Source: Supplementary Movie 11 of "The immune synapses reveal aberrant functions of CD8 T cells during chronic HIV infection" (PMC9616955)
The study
The authors place CD8 T cells from the blood of people with and without HIV on glass-supported planar lipid bilayers that stand in for a target cell surface, and film the contact each cell makes. The bilayer carries fluorescent anti-CD3 antibody, which binds the T-cell receptor complex, and fluorescent ICAM-1, the ligand of the T-cell integrin LFA-1.

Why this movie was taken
The authors sort contacts into several types and film granule release in each; this is one cell of one type. Green is anti-CD3 (TIRF). Red is anti-CD107a Fab fragments added to the medium (TIRF), which label the granule membrane protein CD107a when it appears at the contact surface. Blue is ICAM-1 (wide-field). Single merged panel, 22 frames. Cells were allowed to contact the bilayer for 2 min, then imaged at one frame per minute. No clock or scale bar is visible in the frames supplied. The donor's infection status and the cell's subset are not stated in the movie's legend.

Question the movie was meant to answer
Where and when does CD107a appear at the contact, relative to anti-CD3 and ICAM-1, and how do the three signals change over time?

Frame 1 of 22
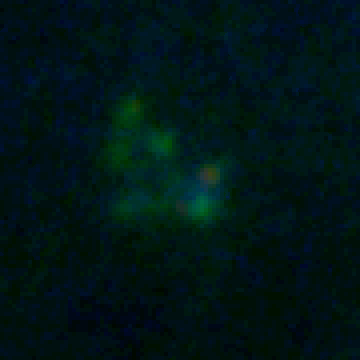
A CD8 T cell has settled on a bilayer that imitates a target cell. Anti-CD3 engages and gathers its T-cell receptor complexes, while mobile ICAM-1 collects wherever LFA-1 binds it. In well-organised cytolytic synapses, known from other work, inward actin flow carries receptor microclusters into a central cluster, LFA-1 and ICAM-1 form a sealing ring around it, and lytic granules travel along microtubules to fuse inside that ring. Fusion exposes CD107a, normally hidden on the inner face of the granule membrane, to the Fab in the medium. The movie therefore tests whether release is matched to this architecture in space and time.

About two minutes into contact, the cell has engaged its receptors but has not organised them: anti-CD3 lies in several separate patches around a dimmer middle, with no central cluster. LFA-1 engagement looks weak and lopsided, since ICAM-1 accumulates mainly beside and over the brightest anti-CD3 patch and forms no closed ring. CD107a is already exposed in two small, faint spots flanking that patch, with a possible third at the far end of the contact. Some granules have therefore probably fused before a mature synapse exists, although one frame cannot exclude CD107a that reached the surface earlier.

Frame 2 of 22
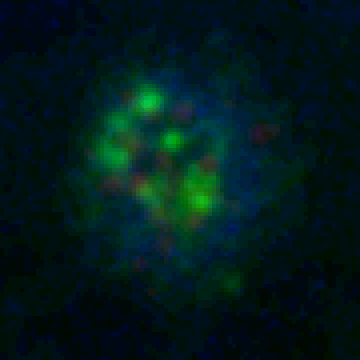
Over this minute the cell goes from tentative attachment to active spreading, and its receptor and integrin engagement rise together. Total anti-CD3 signal more than triples, as several compact clusters form around a still-dim middle, with fainter signal reaching well beyond the first footprint. Receptor signalling is probably driving actin polymerisation at the edge and switching LFA-1 to its high-affinity state: ICAM-1 now forms a faint but closed broad ring, with a weaker centre that holds several of the receptor clusters while others lie under the ring itself. The cell has therefore begun a bull's-eye arrangement, although the receptors are not yet gathered in the middle and the weak ring is not evidence of a tight seal.

CD107a exposure has also spread, from two or three spots to well over a dozen faint ones. Many lie between or beside the anti-CD3 clusters rather than on them. Nearly all fall under the ICAM-1 ring or inside it, and only about a tenth of the signal lies beyond. Granules are therefore probably fusing at many sites across the adhesive contact before any central secretory domain forms. However, spreading could also bring membrane already carrying CD107a into TIRF range, so the spot count is not a count of fusions.

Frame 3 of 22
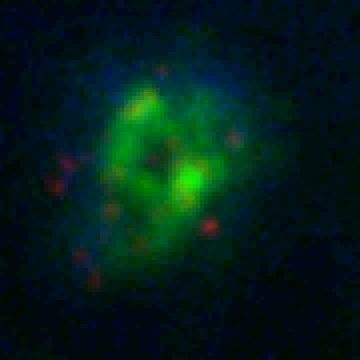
The cell is now joining its receptor contacts into one connected zone. The separate anti-CD3 clusters of a minute ago have given way to a brighter, nearly continuous band around a dim hole, with one dominant cluster on its inner flank, and total anti-CD3 signal rises by about another 80%. Inward actin flow is probably sweeping microclusters together while new receptors bind between them, but the receptors have not gathered into a single centre. LFA-1 engagement does not keep pace: the ICAM-1 ring has opened on one flank and now covers about three quarters of the perimeter.

CD107a exposure increases further and spreads outward, in nearly twenty spots. About half the signal overlaps the anti-CD3 zone, mainly at one end and around the dominant cluster, and the hole holds only a faint trace. The rest lies at or beyond the border, some of it within the ICAM-1 band; the brightest isolated spot sits at the flank where the ICAM-1 ring has opened. Granules are thus probably fusing across the contact and at its edge, without strict confinement by the adhesive ring. Alternatively, exposed CD107a may have drifted outward or been left on the bilayer; at one frame per minute, individual spots cannot be followed.

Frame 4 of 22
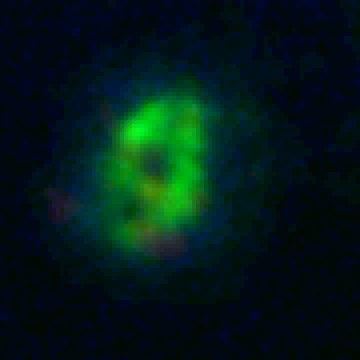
The cell is consolidating its receptors into a compact ring rather than a central cluster. The band of anti-CD3 has tightened and filled in on its weaker side, and the dominant cluster has given way to two strong arcs facing each other across a persistent hole, with a second small gap near one end. Centripetal actin flow is probably drawing receptors inward but stalling short of the centre. LFA-1 engagement is faint but has closed up again: ICAM-1 runs all the way round the receptor ring and is lower beneath it. The cell has therefore segregated its integrins outside its receptors, as in a mature synapse but weakly.

CD107a exposure has moved inward with this. About 70% of the signal now overlaps the anti-CD3 zone, beside the hole and at one end, where it spills past the border; most of the distinct outlying spots are gone, leaving one diffuse patch well outside the receptors. The loss argues against most of those spots being stable deposits on the bilayer. Exposed CD107a may have dispersed in the membrane, been endocytosed, or left TIRF range as the edge retracted. The inward signal could be new fusion or redistribution.

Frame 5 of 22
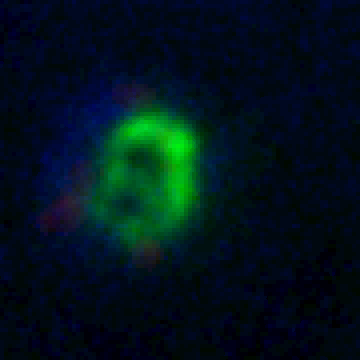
The cell is retracting and becoming lopsided, and its receptor zone is hollowing out rather than centralising. The anti-CD3 footprint shrinks by about a quarter and loses about a third of its signal, leaving a thinner ring with one strong, continuous arc and a weak opposite wall. The two holes have widened, leaving only a faint bridge between them. Receptors there may have been swept into the strong arc, internalised, or released as the membrane lifted. LFA-1 engagement has polarised the other way: the closed ICAM-1 ring has broken into a crescent, bright over and beside the weaker wall and nearly absent beyond the strong arc. Receptor and integrin contacts are thus separating onto opposite sides of the cell.

CD107a signal falls by more than half and has largely disappeared from the ring and its inner edge, so last minute's inward signal was transient, not the start of central release. Over 90% of it now lies outside the receptors in three places: one patch at each end, and a larger one flanking the weak wall, within or bordering the ICAM-1 crescent. That patch has persisted and extended toward the ring, suggesting repeated fusion at a peripheral site, although retained membrane or redistributed CD107a could look the same.

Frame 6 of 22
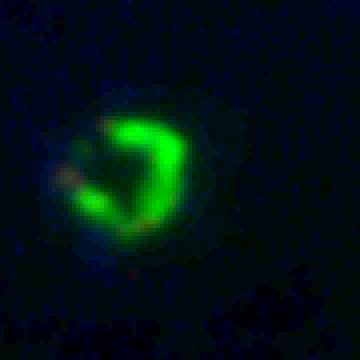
The cell has broken the symmetry of its contact, and its receptor ring has opened into a horseshoe. Anti-CD3 has nearly vanished from the weak wall and the bridge, merging the two holes into one. The strong arc has brightened, and a new cluster marks the opposite limb. Receptors were probably swept into these limbs as actin flow became uneven, though membrane lifting or internalisation at the gap could also remove signal. Such open arcs resemble the motile "kinapses" described in other T cells, and the contact has shifted slightly toward its open side, but one interval does not establish migration. LFA-1 engagement has collapsed at the same time: the ICAM-1 crescent is reduced to two faint remnants beside the weaker limb, and beneath the strong arc ICAM-1 falls below the level of the open bilayer. The loss of adhesion argues against a kinapse, which in this study's own example keeps a broad ICAM-1 zone at its front, and suggests that dense receptor contacts now exclude ICAM-1.

CD107a now lies closer to the receptors, at both tips of the horseshoe and along its closed bend, with one faint spot outside. The strongest patch, at the weaker limb's tip, lies in one of the ICAM-1 remnants. The hollow remains essentially empty. The large flanking patch is gone from its former site, which weakens the idea of a fixed fusion site; its CD107a may have moved to the nearby tip or been replaced by new fusion there.

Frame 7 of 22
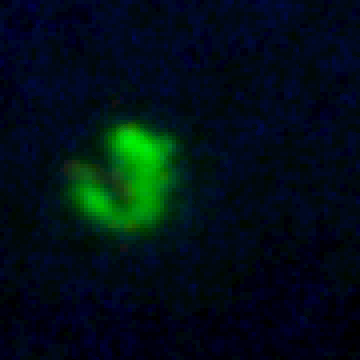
The cell is pulling its receptor horseshoe inward. The strong limb has moved toward the opposite one and broadened, narrowing the hollow to a slit, and its bright outer corner has dimmed. Anti-CD3 now extends along the weaker limb into the tip that carried mainly CD107a a minute ago. Centripetal actomyosin flow or partial retraction of the contact probably drives this. The closed side has moved in without a matching advance at the open end, so this looks more like contraction than migration and weakens the kinapse reading. LFA-1 engagement remains minimal: ICAM-1 is near background, with no seal.

CD107a now appears inside the horseshoe for the first time since it opened, as a faint streak along the slit bordering the strong limb. Granules may have fused in this receptor-poor gap, but the closing limbs could also have carried in CD107a already exposed. Weak signal persists at the weaker limb's tip, around the bend and just outside it, so exposure is not confined to the hollow.

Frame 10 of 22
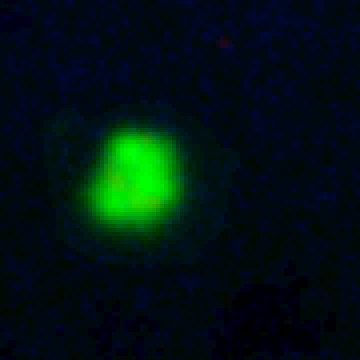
Over these three minutes the cell finally centralises its receptors. The horseshoe's limbs fuse from the closed bend outward: most of the slit fills in the first minute, leaving a side notch that shrinks and is then lost. Anti-CD3 now forms one bright, compact mass, probably because actomyosin flow pulled the limbs together while further receptors were engaged. This supports contraction over migration, since the mass stays in place. LFA-1 engagement does not recover with it: a small ICAM-1 patch sits just outside the strong limb's tip for two minutes and is then lost, and beneath the mass ICAM-1 stays below the level of the open bilayer. The contact is now held mainly through the receptors, which probably exclude ICAM-1 from their dense cluster.

CD107a exposure, though weak, comes to lie over the receptors. It appears first at the strong limb's tip, beside the ICAM-1 patch, and in the notch's mouth; then at that tip, along the closing seam and on the outer flank; and finally as a short arc within the mass, where about nine tenths of the remaining signal lies. Limited fusion may be continuing there, or the closing limbs may have carried older CD107a inward; intense anti-CD3 could mask some. A faint spot far from the contact may be shed material or free label.

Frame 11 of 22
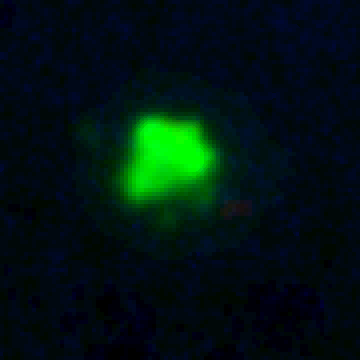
The cell keeps its receptors gathered while the whole contact appears displaced, by about 40% of its own width within one minute. The anti-CD3 mass and the faint anti-CD3 haze around it move together, so this is not contraction in place. It may be a brief crawl, but a shift of the stage cannot be excluded: the fluid bilayer carries no fixed mark to judge by, a faint anti-CD3 patch lying apart on the trailing side shifts as well, and the focus sharpens at the same moment. The mass itself tightens into a lobed wedge, strongest in the leading lobe, probably through uneven actomyosin activity, with weak anti-CD3 projections along one side. These may be receptors left behind or newly engaged microclusters. ICAM-1 shows no clear accumulation around the mass and stays depleted beneath it, so LFA-1 is not visibly anchoring the contact.

CD107a has almost vanished from the mass, apart from a possible trace near its leading side. Its clearest signal is a small, dim patch well outside the receptors, within the outer haze. A granule may have fused there, or older CD107a may have been redistributed. Receptor gathering has therefore not established sustained central release. The distant spot is gone, arguing against a stable deposit.

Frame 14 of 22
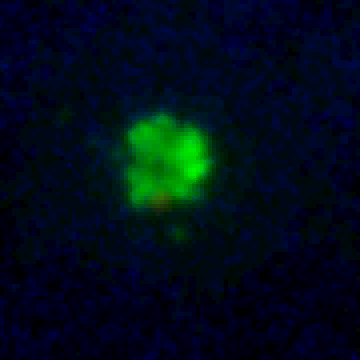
The cell fails to hold its receptors in a central cluster: the compact mass reopens into a lobed ring. Anti-CD3 dims first toward one edge, then a weak centre appears, and by the last minute most of the contact is fainter and broken into lobes, with one flank still strong. Receptors in the centre may have been internalised, pulled outward, or lifted from the bilayer. Bleaching could add to the overall loss but would not by itself make a hole. The mass stays in place, so the earlier displacement was not the start of sustained migration. Small anti-CD3 patches now stand apart from the mass on two sides and persist through the interval; they could be contacts at the tips of thin protrusions or receptor-bearing membrane shed onto the bilayer. ICAM-1 shows slightly in the thinning centre and beside one flank, then is lost again without forming a ring.

CD107a exposure returns, but at the receptor border. One bright spot appears at one edge with weaker patches around it, then signal lies on the strong flank with only a trace near that edge, and finally a dim patch marks the edge site again. Repeated fusion there is possible, as is lingering CD107a. The new hollow shows no clear CD107a, so its opening does not coincide with visible central release.

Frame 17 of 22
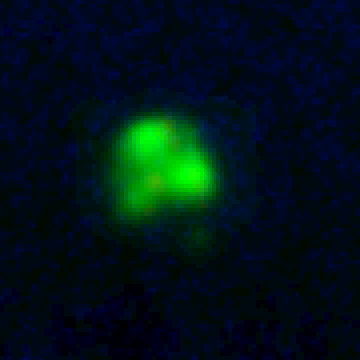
The cell regathers its receptors, but into three unequal lobes rather than one centre. Anti-CD3 rebounds within a minute, so bleaching cannot explain the earlier dimming; renewed membrane apposition or receptor engagement probably contributes, though softer focus makes brightness less certain. The strong flank first forms a curved arm around a side notch, then shortens into a compact lobe as the notch partly fills, probably under continued actomyosin contraction. LFA-1 engagement stays weak: a small ICAM-1 patch outside the notch lasts one frame, and no seal follows.

CD107a now reaches the interior. Faint signal at the border and in the notch is followed by a clearer spot near the former hollow, between the lobes, which persists more weakly a minute later. The border patch fades as this spot appears, so inward transport is as plausible as new fusion. Weak CD107a remains along other edges, so exposure is still multifocal and unsealed, even with this late, more central site.

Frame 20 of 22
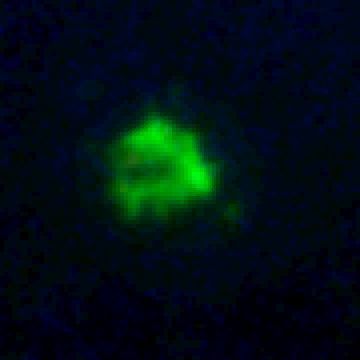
The cell returns to a hollow receptor ring instead of building a stable centre. Anti-CD3 first surrounds a dim middle, then appears as a broad bright arc joining the two strongest lobes, and finally forms a more continuous ring with an elongated hollow as the side notch is bridged. The broad, filled-in view in the middle of this interval is badly out of focus and is no evidence for regathering; the sharp views before and after both show a hollow. Actin remodelling is probably redistributing receptors around the rim. Anti-CD3 also forms short projections at the edge. A small separate anti-CD3 patch again lies outside, as in earlier minutes but not at a fixed place, which fits a protrusion tip or loose receptor-bearing material better than an immobile deposit. ICAM-1 shows no ring and stays depleted beneath the receptors.

CD107a does not hold its interior site. It fades to almost nothing near the notch, then shows as faint spots on the ring's weaker side, one at the hollow's inner margin and one near the outer border. Limited fusion there or redistribution of older CD107a could explain this; sustained central release is not supported.

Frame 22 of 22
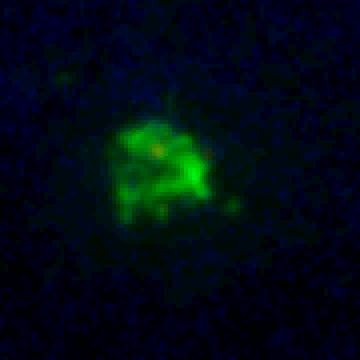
The cell ends at about 23 minutes of contact without a stable centre: its receptors still form an uneven, hollow ring. Anti-CD3 brightens into a thick arc for one minute, then dims and splits into lobes around a partly divided hollow. The brighter view is also a little softer and partly saturated, so it is weak evidence for new receptor engagement; the lobed ring is the safer reading. LFA-1 builds no ring: ICAM-1 is slightly less depleted in the hollow's weaker side but shows no clear accumulation. Small detached anti-CD3 patches persist, one close by and one farther out, so they are more than a momentary protrusion. Since such patches have changed position over previous minutes, they are probably mobile material or tethered tips rather than fixed deposits.

CD107a changes site again. One spot on the hollow's weak side disappears, and a clearer one appears on the inner margin of the opposite arc, either by new fusion or by redistribution. Another spot, on the strong lobe's outer edge, weakens but persists and is left just outside as the receptors draw inward. Across the movie, CD107a exposure starts early, is greatest while a faint ICAM-1 ring exists, and then declines to a few short-lived spots lying over or at the border of the receptor mass, with no sustained central site.

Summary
A CD8 T cell on this bilayer gathers T-cell receptor complexes through anti-CD3, binds ICAM-1 through LFA-1, and exposes CD107a when granules fuse. In efficient synapses, known from other work, actin flow centralises receptors within an adhesive ring and granules fuse inside it. This cell started that arrangement and then lost its adhesive part. By 3 min of contact it had spread, with a faint closed ICAM-1 ring around and between separate receptor clusters. Receptors merged into a band and then a ring by 4–5 min, still surrounded by faint ICAM-1. From 5 to 8 min the cell retracted: the ICAM-1 ring broke into a crescent and vanished, while the receptors opened into a horseshoe at 7 min. That closed into a compact mass by 11 min, beneath which ICAM-1 stayed below the level of the open bilayer. The mass appeared displaced at 12 min, perhaps by stage movement, and reopened into a lobed ring by 15 min. Partial regathering followed, with an uneven hollow ring at 21–23 min. Uneven actomyosin flow probably drove these changes. The contact ended held mainly through receptors, with little visible integrin engagement.

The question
CD107a appears from the first frame, before receptors organise. It peaks in frames 2–4 as many scattered spots, the period when the faint ICAM-1 ring exists. In frame 2 nearly all of it lies under or inside that ring; in frame 3 about half lies at or beyond the receptor border; in frame 4 about 70% overlaps the receptors; in frame 5 it is weaker and almost all outside them. As ICAM-1 is lost and receptors compact (frames 6–10), the remaining CD107a comes to lie over the receptor mass. Later exposure is weak and short-lived, at the border (frames 12–15) or interior (frames 16–17 and 22), with no sustained central site. ICAM-1 is thus early and transient, anti-CD3 persists, and CD107a fades. One-minute intervals cannot separate new fusion from redistribution, and strong anti-CD3 may mask weak CD107a.

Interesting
First, adhesion fails before the receptors compact: ICAM-1 goes from a closed ring in frame 4 to none in frame 7, while anti-CD3 persists. The timing is clear; the cause is not. LFA-1 may have been deactivated, or the edge may have lifted as the cell retracted. In mouse CD4 T cells, loss of WASP and actomyosin tension breaks synapse symmetry (PMC7049817). Imaging F-actin and active LFA-1 together, with and without manganese to hold LFA-1 active, would test this.

Second, most CD107a patches last only a minute or two, and total exposure drops sharply after frame 4. The membrane protein may be endocytosed or diffuse below detection, or the early store of granules may be spent. In NK cells on bilayers, LAMP-1 (CD107a) release and retrieval occur together in a stable central cluster that needs ICAM-1 (PMC5241346), so the lost ICAM-1 ring may explain why no such cluster forms here. Subsecond TIRF with a pH-sensitive granule reporter would time fusion, and an endocytosis inhibitor would test retrieval.

Third, small anti-CD3 patches lie apart from the contact in many frames from about frame 11 and change position between minutes. T cells can shed receptor-bearing vesicles onto bilayers (PMC6748831), but protrusion tips or loose antibody clusters could look the same. My confidence is low. A membrane dye with TCR labelling, followed by cell removal, would distinguish deposits from attached membrane.

